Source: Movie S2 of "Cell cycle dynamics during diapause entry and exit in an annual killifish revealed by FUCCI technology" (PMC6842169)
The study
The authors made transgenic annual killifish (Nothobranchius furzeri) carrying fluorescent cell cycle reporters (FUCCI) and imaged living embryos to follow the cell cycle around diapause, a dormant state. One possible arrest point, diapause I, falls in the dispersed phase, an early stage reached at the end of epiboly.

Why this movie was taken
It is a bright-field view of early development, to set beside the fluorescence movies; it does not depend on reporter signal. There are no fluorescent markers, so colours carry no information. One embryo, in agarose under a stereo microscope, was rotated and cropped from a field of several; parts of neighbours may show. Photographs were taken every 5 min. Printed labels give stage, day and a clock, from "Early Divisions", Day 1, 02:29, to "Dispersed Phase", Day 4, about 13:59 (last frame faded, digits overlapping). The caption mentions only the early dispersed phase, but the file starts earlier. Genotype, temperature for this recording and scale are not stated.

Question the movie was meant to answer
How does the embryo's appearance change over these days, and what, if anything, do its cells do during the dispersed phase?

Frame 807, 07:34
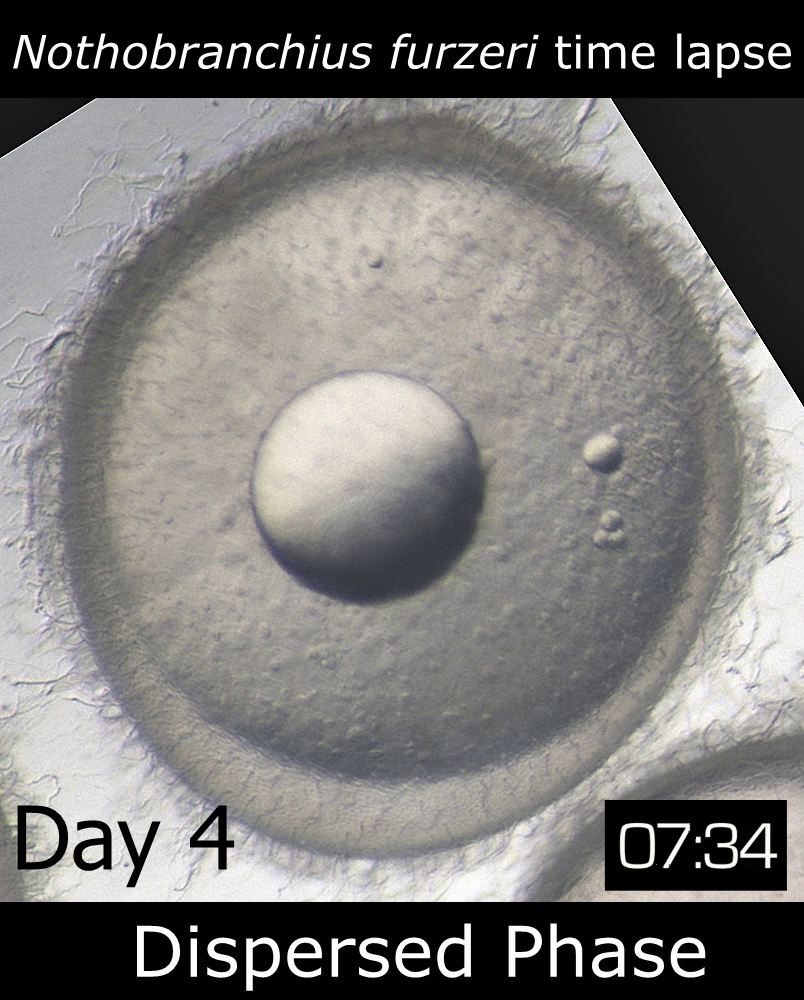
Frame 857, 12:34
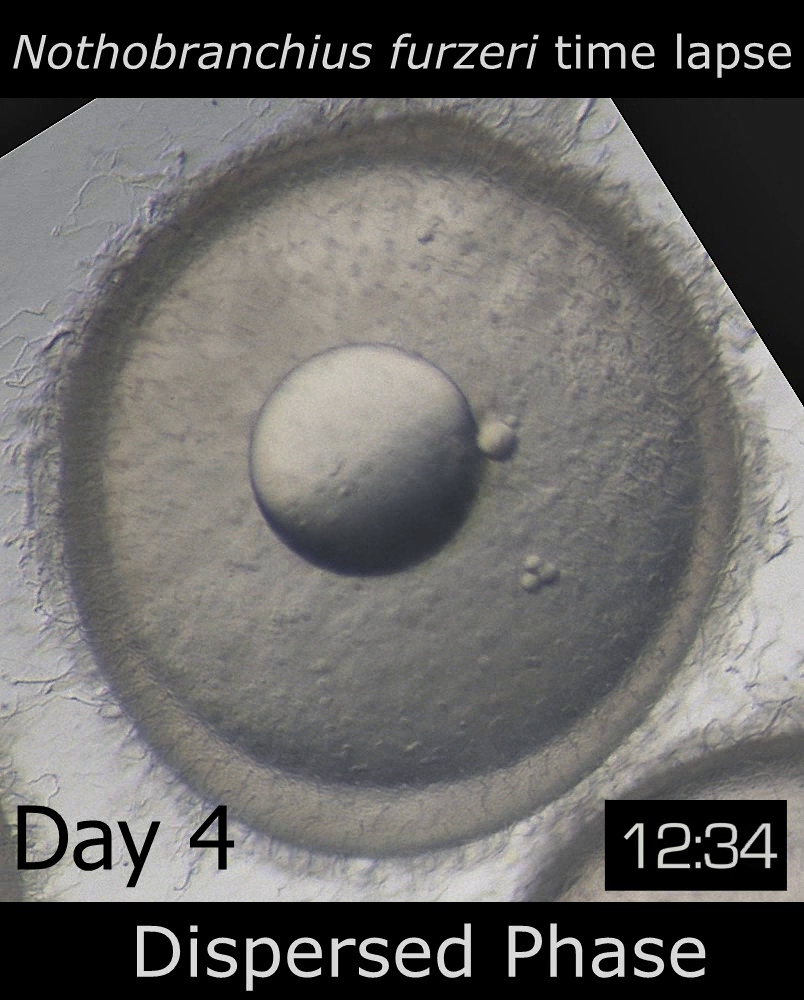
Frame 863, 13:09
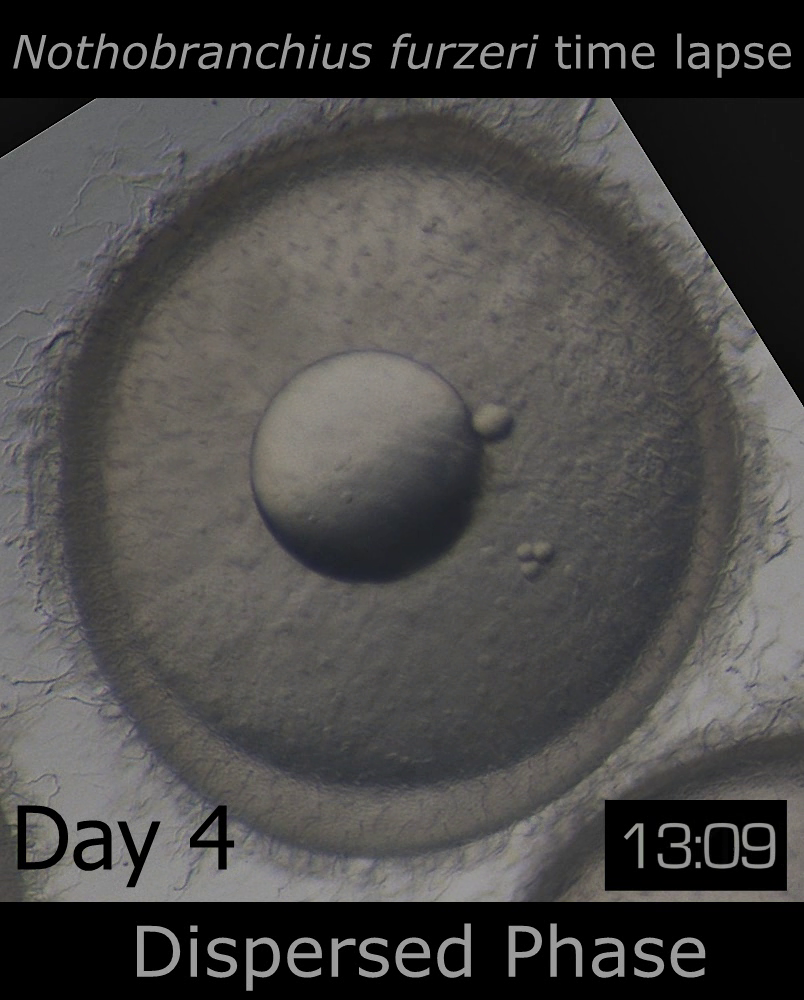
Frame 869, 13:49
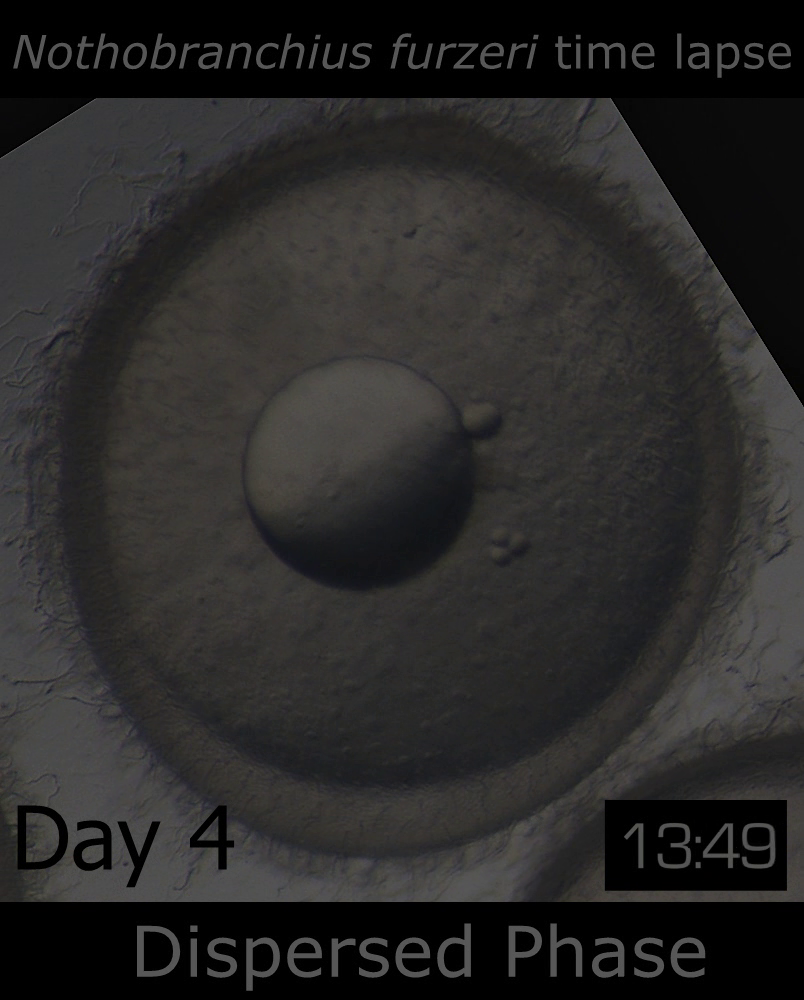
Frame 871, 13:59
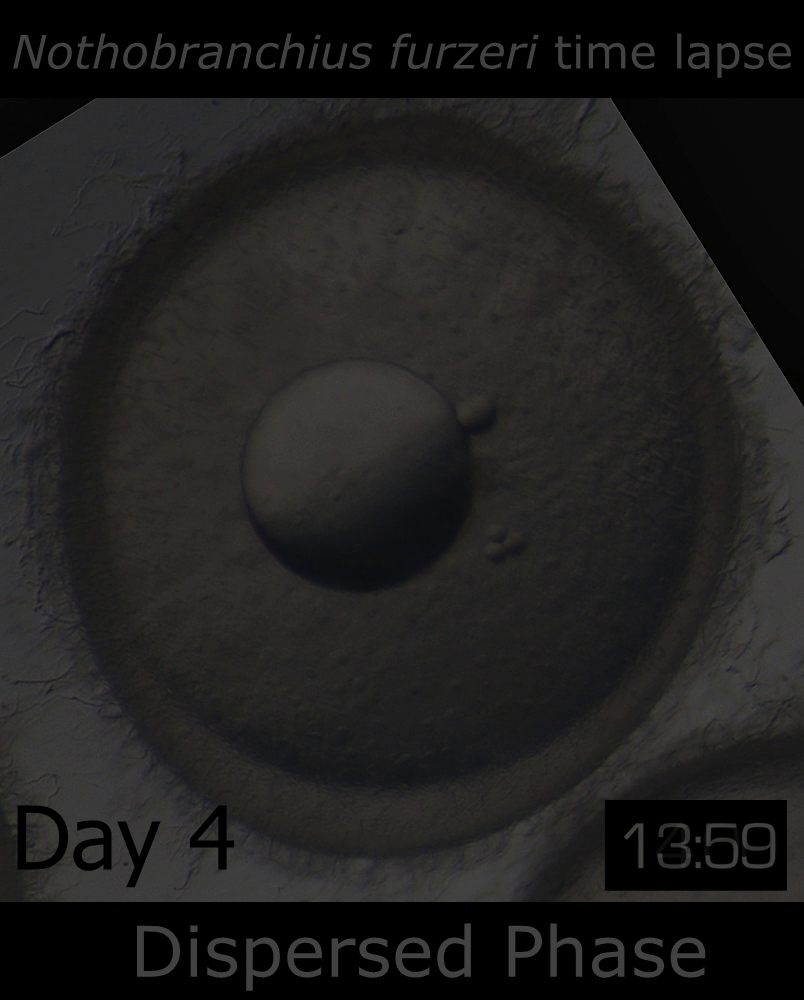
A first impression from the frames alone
Main lipid droplet makes a large vegetal excursion and returns while a nearby droplet moves the opposite way. Seen: between Day 4 06:34 and 08:59 the largest droplet travels vegetally by roughly a third of its diameter, and it is back near its start by 11:25. From 07:34 to 08:59 the isolated droplet moves animalward, then vegetally as the largest returns. The three-droplet cluster moves much less. The earlier notes report that animal-pole cells hardly share the swing. Inference: rigid rolling of the egg cannot move two neighbouring droplets in opposite directions along one axis. A recirculating flow in a closed, nearly incompressible yolk can. Contraction pulses of the enveloping layer or yolk cortex are a plausible driver; contractions of enveloping-layer cells are reported in another annual killifish (PMC5465322). If so, the droplets report mechanical activity in an embryo that may be dormant or near dormancy.

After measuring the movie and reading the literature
Oil droplet swings inside a still killifish egg
In one killifish embryo the largest yolk oil droplet, after many hours near its resting place, drifted about a third of its width towards the lower pole and came back within about four hours, while the cell layer over the yolk hardly turned; what pushed it is unknown.

This is one large swing in one embryo. The cause cannot be tested here: there is no cortical marker, no inhibitor and no second bright-field embryo, and the two other movies opened show only nuclei.

Oil droplets float, so here they sit near the middle of the view under the top of the yolk. From about frame 490 to frame 765 the main droplet hardly left its resting point. It then moved sideways, and between frames 797 and 821 drifted 76 px towards the lower pole, a third of its width, returning by frame 837. That part of the report is right.

The opposite movement of the small neighbour is only partly right. At first both go the same way; the neighbour climbs later, at frames 809-821. Across the dispersed phase the two moved oppositely in 5 of 8 vertical and 5 of 11 horizontal steps, as chance would give. The cluster also moves. A single recirculating flow is therefore not supported, although the small droplet and the cluster do drift sideways together (9 of 11 steps), so some local shared motion exists.

Did the embryo roll? The reader's argument fails, because an axis between two droplets would move them oppositely. The cell layer gives the answer. In 20 of 20 steps it turned less than 0.26 degrees about the needed axis, about 1 degree in total over the outward leg, where 14-24 were needed. Artificial swings of 5, 14 and 24 degrees, added beneath the fixed chorion pattern, were recovered within half a degree. Chorion and agarose moved about a pixel. So the droplet moved inside the yolk, which differs from the whole-embryo drift that the paper corrects. This is the firmest result.

The return probably needs no engine: on day 2 the same droplet shifted at similar speed after fusions, and in hake a free oil drop rises when the egg is turned. That is one comparison, so it stays an inference.

The outward push is unknown. The lower-left yolk outline stepped out by about 12 px meanwhile. But only 1 of 2 clear outline changes came with a swing, the step did not reverse, and its fastest part came at the turn-round. Contraction pulses are not shown, and the cited paper describes single cells in another species.

The source figures I viewed show nuclei, tracks, counts or a scheme, never droplets. A very similar time lapse accompanies an earlier paper. Dormancy of this embryo is not established. What remains new is a spontaneous excursion of an oil droplet beneath a non-rotating cell layer, seen once.

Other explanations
1. Rigid rolling of the embryo plus buoyant return (~5%). For: the paper says embryos and yolk often move and needed drift correction. Against: 20 of 20 steps show almost no rotation about the needed axis, with an end-to-end control. The reader's argument was faulty: a rotation axis passing between two droplets can move them oppositely. The cell-layer measurement, not the opposite motion, excludes rolling.
2. Dish or agarose disturbance (~2%). Against: chorion shift ~1 px.
3. One recirculating flow driving both droplets oppositely (~8%). For: opposite motion over frames 809-821. Against: same direction over 797-805; opposite in only 5 of 8 vertical and 5 of 11 horizontal 40 min steps; correlations -0.15 to -0.48 with shift-test p 0.17-0.58; the nearby cluster moves down at 813-821 while the isolated droplet moves up; expected return flow is only ~0.2 of droplet speed (my estimate), but the isolated droplet moved about as far as the main one.
4. Contraction pulses of the enveloping layer (~15% as driver). Against: no coherent converging flow in the binned cell motion (coarse, and it shows crawling cells rather than the enveloping layer); no repeated pulses. The cited paper reports single-cell contractions in another species.
5. Contact or attraction between droplets (~25% as contributor). For: the isolated droplet touches the main one at about 777-781, parts by 789 and touches again from about 829. Against: peak excursion occurs while they are apart.
6. Slow passive change of yolk shape or of its fit against the chorion shifting the highest point (~20%). For: lasting outline step. Against: a reversible 24 degree swing is large for a 12 px lasting step.

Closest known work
Nearest, PMC10959951 (opened): in hake eggs the oil drop floats freely in the yolk sac and rises when the egg is twisted. Same: a buoyant, free drop that re-centres. Differs: marine species, single drop, manual turning. Left as new here: a spontaneous excursion of a drop under a non-rotating cell layer, n = 1.
PMC6842169 (source, opened): same movie; yolk movement treated as whole-embryo drift; droplets not discussed in what I read.
PMC4177712 (opened): its Additional file 1 is a bright-field N. furzeri time lapse from one cell to dispersed phase, by caption very similar and possibly the same recording; passages found describe cells, not droplets.
PMC5465322 (opened): annual killifish A. nigripinnis; contractions of single enveloping-layer cells that deep cells follow. Same: mechanically active outer layer. Differs: no yolk or droplet displacement.
PMC12912265 (abstract only): actomyosin flow in the zebrafish yolk cell during epiboly.

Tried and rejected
Surface flow without background removal: pinned by static chorion texture, not used. First rotation control turned already-cleaned images, so could not test pinning; replaced by the end-to-end control. First droplet track: search window too small (steps clipped at 12 px), re-tracked; the a check mask and its droplet-versus-rotation correlations (0.22 and 0.03) used that first track and are not relied on. Outline by profile correlation: locked in steps, replaced by a half-level edge. Systematic main-isolated opposition: not found. Isolated-cluster horizontal correlation is significant (r 0.40-0.53; same direction in 9 of 11 forty-minute steps), so these two on the same flank drift together sideways, which is some evidence for a shared local motion there, against fully independent wandering. Searches for droplet excursions or yolk pulses in killifish or medaka found no match; older non-open papers could not be searched.

